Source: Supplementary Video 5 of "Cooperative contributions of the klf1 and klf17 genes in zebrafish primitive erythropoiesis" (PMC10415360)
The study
The authors use CRISPR–Cas9 to make zebrafish lacking klf1, klf17 or both. These genes encode Krüppel-like transcription factors expressed where the embryo makes its first (primitive) red blood cells. They test what the two genes do in the production, maturation and circulation of these cells.

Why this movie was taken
It is the wild-type control for counting blood cells moving through the intersegmental vessels (ISVs) of the trunk; a companion movie shows the klf1-klf17 double mutant. A living wild-type fish at 3 days postfertilization, anaesthetised with tricaine and mounted in methylcellulose, is filmed with a high-speed camera. The picture is a single greyscale transmitted-light view with no fluorescent marker visible. The related figure uses the urogenital opening as a position landmark, but it is not labelled in these frames. Frame interval, playback speed and scale are not given; no clock or scale bar is printed.

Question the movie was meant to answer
Do blood cells move through the ISVs of a wild-type fish, where, and how many pass?

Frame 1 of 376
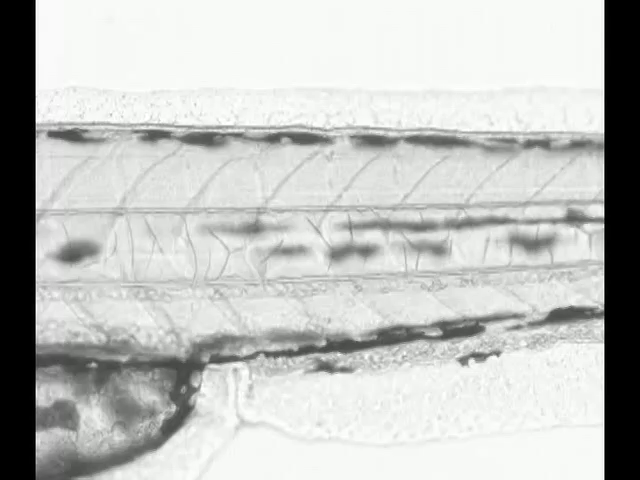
This is the trunk of a 3-day-old zebrafish around the gut's end, head toward the pigmented yolk and gut region, where circulation depends on primitive red cells. The heart drives blood tailward through the dorsal aorta beneath the notochord, and veins return it below. In zebrafish generally, ISVs branch off these axial vessels, climb between the somites and join a longitudinal vessel above the spinal cord; arterial ISVs carry blood up and venous ones bring it down. They are so narrow that the nucleated red cells pass nearly in single file, so passing cells can be counted.

Klf1 and Klf17 are expressed where these red cells form, and the wild-type count sets the baseline for fish lacking both factors.

The trunk looks intact: the notochord shows the walls of its large vacuolated cells, oblique myosepta separate the muscle segments, and melanophores form the pigment stripes. Small refractile bodies just beneath the notochord are probably blood cells in the aorta. Granular tissue ventral to the tail muscle may include the caudal vein and its blood-forming niche. The oblique lines are mainly myosepta, so they do not by themselves show perfused ISVs. A still frame cannot show flow; moving cells must be followed across frames.

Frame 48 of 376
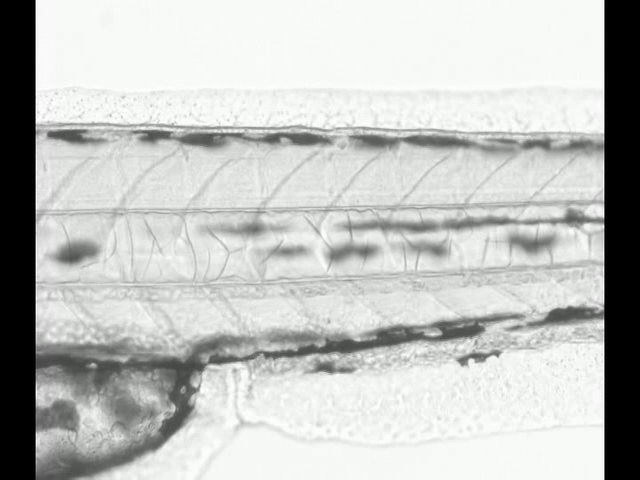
The heart is driving red cells tailward through the dorsal aorta in pulses, and the axial vein ventral to the muscle carries them back toward the head. From one frame to the next the aortic pattern shifts tailward and the venous grain shifts headward, while the notochord walls and myosepta hold still. Aortic speed rises about fourfold and falls again roughly every 11 frames, which is the heartbeat. Frame 48 lies at a peak of flow, so the streaked look of the aortic cells there is probably motion blur, although compression could also soften them.

Blood is also passing through the ISVs. Just headward of the gut's end, about half a dozen small dark bodies travel one after another down a steep line between the dorsal longitudinal vessel and the axial vein, as red cells do in a venous ISV. The steep ISV nearest the head carries cells down too, while an ISV in the tailward trunk carries them up from the aorta, so it is arterial. These are passages that can be followed, and they show both limbs of the ISV circuit working.

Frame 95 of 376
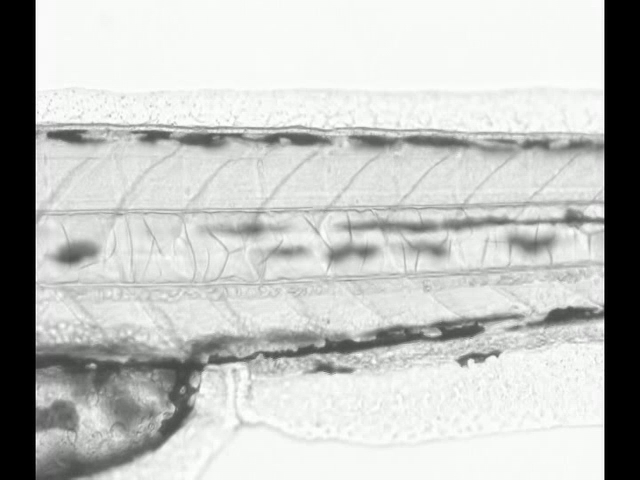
Pulsatile flow continues, and frame 95 catches the aorta slowing just after a peak: the cells were fastest about two frames earlier and reach their slowest about four frames later. The venous stream toward the head varies far less over the beat, so most of the pulse is lost before blood returns.

The ISVs keep passing red cells, but not equally. In a sparsely supplied venous ISV toward the tail, only two cells enter from the dorsal side, one at about frame 47 and another at about frame 67. Each can be followed down past the notochord to the aorta's level, taking roughly two and a half heartbeats. The venous ISV just headward of the gut's end carries several cells in the same time. The tailward arterial ISV keeps sending cells up.

Cells in the dorsal longitudinal vessel move away from arterial ISVs on either side and toward venous ones. This closes the circuit from aorta to ISV, across the top and down again, with the small bodies below the dorsal pigment being cells in transit.

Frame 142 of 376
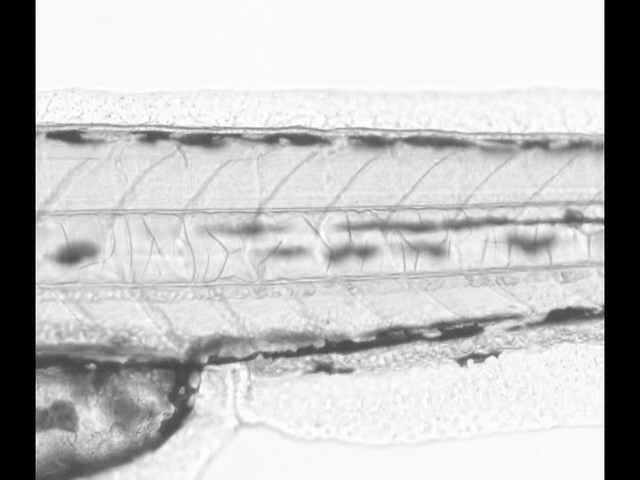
Red cells keep streaming tailward through the dorsal aorta, and frame 142 falls in the slower part of a beat. Toward the tail, several aortic cells have angular outlines with dark edges, while others look broad and rounded. Maturing zebrafish red cells flatten into discs, so these cells are probably turning between face-on and edge-on views as they are carried along.

Flow in the tailward arterial ISV is briefly interrupted. From about frame 107 a dark body, probably a red cell, sits in its lower part beside the notochord. Above it, no cells pass for about 10 frames, roughly one heartbeat. From about frame 115 cells climb again in quick succession. A cell that temporarily blocks a vessel barely wider than itself would explain this, and such occlusion is known from zebrafish trunk microvessels [PMC5747476].

In the venous ISV just headward of the gut's end, a close file of cells enters from the dorsal longitudinal vessel at about frame 140. At frame 142 it lies in the upper part of the vessel and is moving down.

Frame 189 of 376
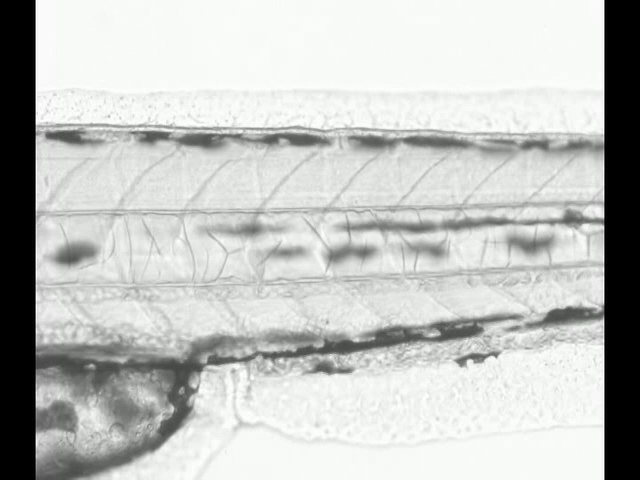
The file of red cells that entered the venous ISV just headward of the gut's end at frame 142 has completed its passage. Its members stayed nearly single file, spread apart as they moved down, passed the notochord and left the bottom of the vessel by about frame 165, some two heartbeats after entering. Others followed, and by frame 189 a new cell is entering the top. This is direct evidence of downward, venous ISV flow.

In the dorsal aorta, darker, cell-rich stretches alternate with smoother ones, and both are carried tailward with the pulse. Frame 189 is close to the slowest point of a beat, so cells moving too fast to resolve are unlikely to explain the smoother stretches there. Uneven packing of cells is more likely, though cells lying out of focus could contribute.

The sparsely supplied venous ISV toward the tail receives its last cell of this interval at about frame 170. That cell is nearing the lower end by frame 189, and the vessel behind it is empty.

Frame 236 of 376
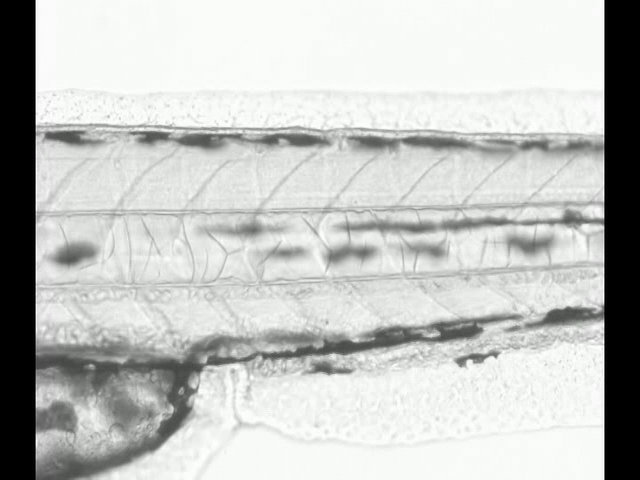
Blood keeps pulsing tailward through the aorta and returning toward the head in the axial vein, with the beat unchanged at about 11 frames. Frame 236 falls in the slow part of a beat, and cell-rich and smoother stretches continue to be swept along the aorta.

The ISVs now differ strikingly in supply. Toward the tail, the sparse venous ISV finishes emptying by about frame 205 and then receives no cell for the rest of the interval, around three heartbeats without one. Neighbouring ISVs keep working: the tailward arterial ISV sends cells up, and about ten cells enter the venous ISV just headward of the gut's end and travel down it. Above the gut, another venous ISV carries a single slow cell from its upper part to near its lower end.

The empty vessel is therefore probably a matter of how cells are shared at the dorsal branch points, since the heart and the neighbouring vessels show no pause. Plasma may still be flowing through it, but this view cannot show plasma.

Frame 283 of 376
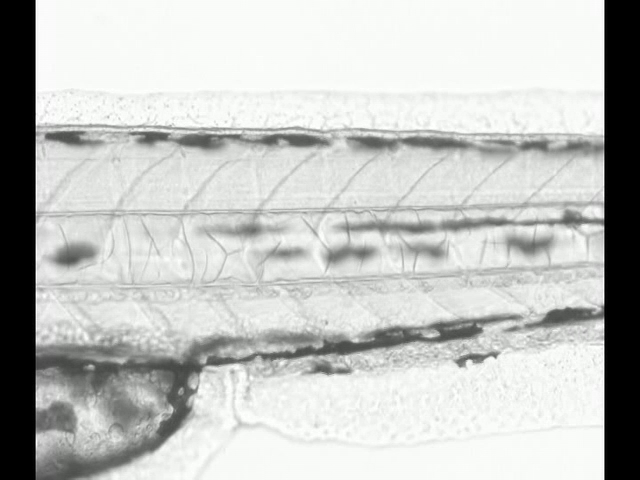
Red cells return to the sparse venous ISV toward the tail. After a gap in which none entered, one cell comes in from the dorsal side at about frame 272 and can be followed down to the notochord by frame 283. Since its neighbours carried cells throughout, the gap reflects uneven sharing of cells between vessels and not a pause in circulation.

The venous ISV just headward of the gut's end carries a run of cells downward, several of them closely spaced, and those near its top account for the small rounded outlines below the dorsal pigment toward the head.

In the dorsal aorta, frame 283 falls as flow accelerates toward a peak. Outlined cells lie under the middle of the notochord, a stretch with weaker outlines at frame 236, while the tailward row has become less distinct. This fits cell-rich stretches carried along by the pulse, with faster motion softening some outlines. A small dark spot in the ventral muscle stays put throughout, so it is a fixed tissue feature and a useful contrast. The axial vein keeps moving blood toward the head.

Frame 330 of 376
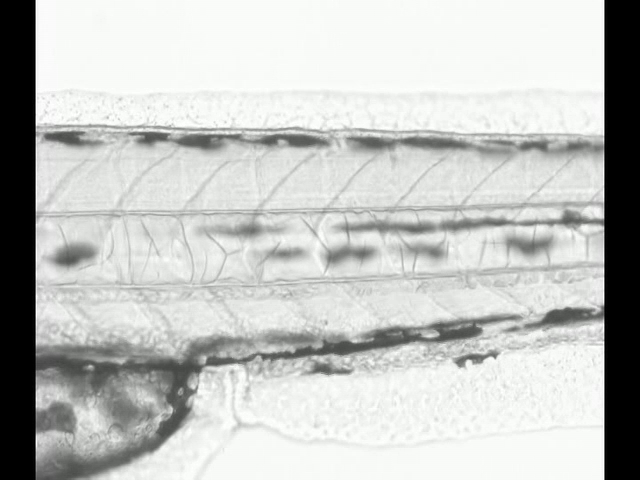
A red cell, or a small tight group, is entering a venous ISV around the middle of this trunk stretch. The dark body appears just below the dorsal pigment at about frame 318, lingers at the vessel's bend, and then elongates and moves down the steep line through frame 330. Its position shifts progressively from frame to frame, so this is a descent, much slower than the flow in the aorta.

Other venous ISVs also deliver cells downward. The sparse one toward the tail passes a single cell from top to bottom between about frames 297 and 325. Above the gut, two slow cells descend one after the other, slowing as they near the vessel's lower end. The tailward arterial ISV continues to send cells up.

Frame 330 lies at a peak of aortic flow. The tailward row has regained dark-edged, angular cells, while the stretch under the mid-notochord is less distinct, again fitting uneven groups swept along by the pulse. The axial vein keeps returning blood toward the head.

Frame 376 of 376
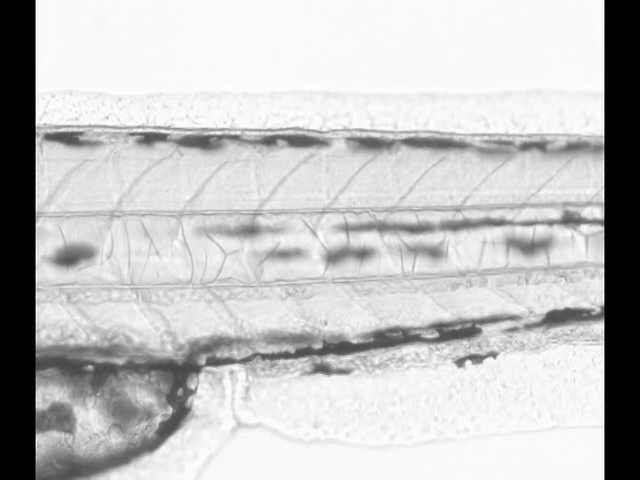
The red cell or small group that began descending the mid-trunk venous ISV completes much of its passage. From just below the dorsal pigment at frame 330 it moves down to the notochord's upper edge by about frame 342 and beside the notochord by about frame 352, fading partly as it leaves focus. It is absent from the top at frame 376 because it has moved on; fainter bodies seen at the same bend meanwhile are probably later cells entering.

The sparse venous ISV toward the tail passes another cell between about frames 343 and 373, and one more is on its way down at the end. Above the gut, two cells follow each other down a venous ISV and slow near its lower end. The venous ISVs nearest the head and tailward of the gut's end still pass cells steadily.

Circulation therefore persists to the end without a visible pause. The aortic beat is still about 11 frames, giving some 33 beats in the whole recording, and frame 376 falls near a peak of flow. Red cells move up arterial ISVs and down venous ones throughout.

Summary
The heart drives primitive red cells tailward through the dorsal aorta in pulses. Some turn up arterial ISVs, move along the dorsal longitudinal vessel and descend venous ISVs; an axial vein carries blood back toward the head. This movie shows each of these limbs working in a wild-type trunk from frame 1 to frame 376; no clock is given.

Aortic speed rises and falls about fourfold roughly every 11 frames, or some 33 heartbeats in all. Frame 48 lies near a peak, frame 95 just after one, and frame 189 near a minimum. Outlines tend to be softer when flow is fast, but cell-rich and smoother stretches also travel tailward, so packing is uneven too.

Single cells can be followed along ISVs. A close file enters a venous ISV just headward of the gut's end at about frame 140 and leaves it by about frame 165. A slower cell or group descends a mid-trunk ISV between about frames 318 and 352. Circulation neither stopped nor steadily declined.

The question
Yes. Blood cells move through ISVs along the whole trunk stretch shown, at nine successive positions from above the gut to the tailward edge. Venous, downward flow is seen at seven of these. Upward, arterial flow is seen at three: clearly in one tailward ISV, and less sharply just behind the gut's end and above the gut. One position above the gut shows both directions, probably because a vessel on the far side lies behind a nearer one.

Over the recording, roughly 60 to 70 cells pass down the ISV nearest the head, 45 to 50 down the one just headward of the gut's end, and 65 to 75 down the next venous ISV behind it. About 11 passages occur in a sparse venous ISV toward the tail and about 10 in one above the gut. At least 50 or so climb the tailward arterial ISV. Closely spaced or defocused cells make the larger figures approximate, and they cannot be turned into rates per second without the frame rate. In the companion double-mutant recording cells also pass up and down ISVs, so the comparison is one of number; one fish of each cannot settle it.

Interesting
1. Venous ISVs receive very unequal traffic. The sparse one toward the tail takes about one cell per three beats and gets none between about frames 170 and 272, while others take one to two per beat. Cells may be shared unevenly at dorsal branch points. Confidence is high for the difference, low for the cause. Tracking gata1:DsRed cells through these junctions, with vessel diameters, would test it.

2. The tailward arterial ISV carries no cells above a lodged body for about one beat, around frames 107 to 115, then resumes in quick succession. Red cells transiently occlude zebrafish trunk microvessels, and this feedback is proposed to even out their delivery [PMC5747476]. Confidence is moderate, because the cell's contact with the wall is not resolved. A vessel reporter with labelled cells would show it.

3. The pulse is strong in the aorta but weak in the axial vein, where speed varies only about 1.4-fold. Vessel resistance and compliance probably damp it. Confidence is high for the difference, low for the cause; pressure or vessel-wall measurements would help.

4. Aortic cells look rounded at some moments and angular with dark edges at others, as at frame 142. They may be flattened discs tumbling between face-on and edge-on views, or cells of differing maturity. Confidence is low; following single cells at higher magnification, in wild types and mutants, would separate these.

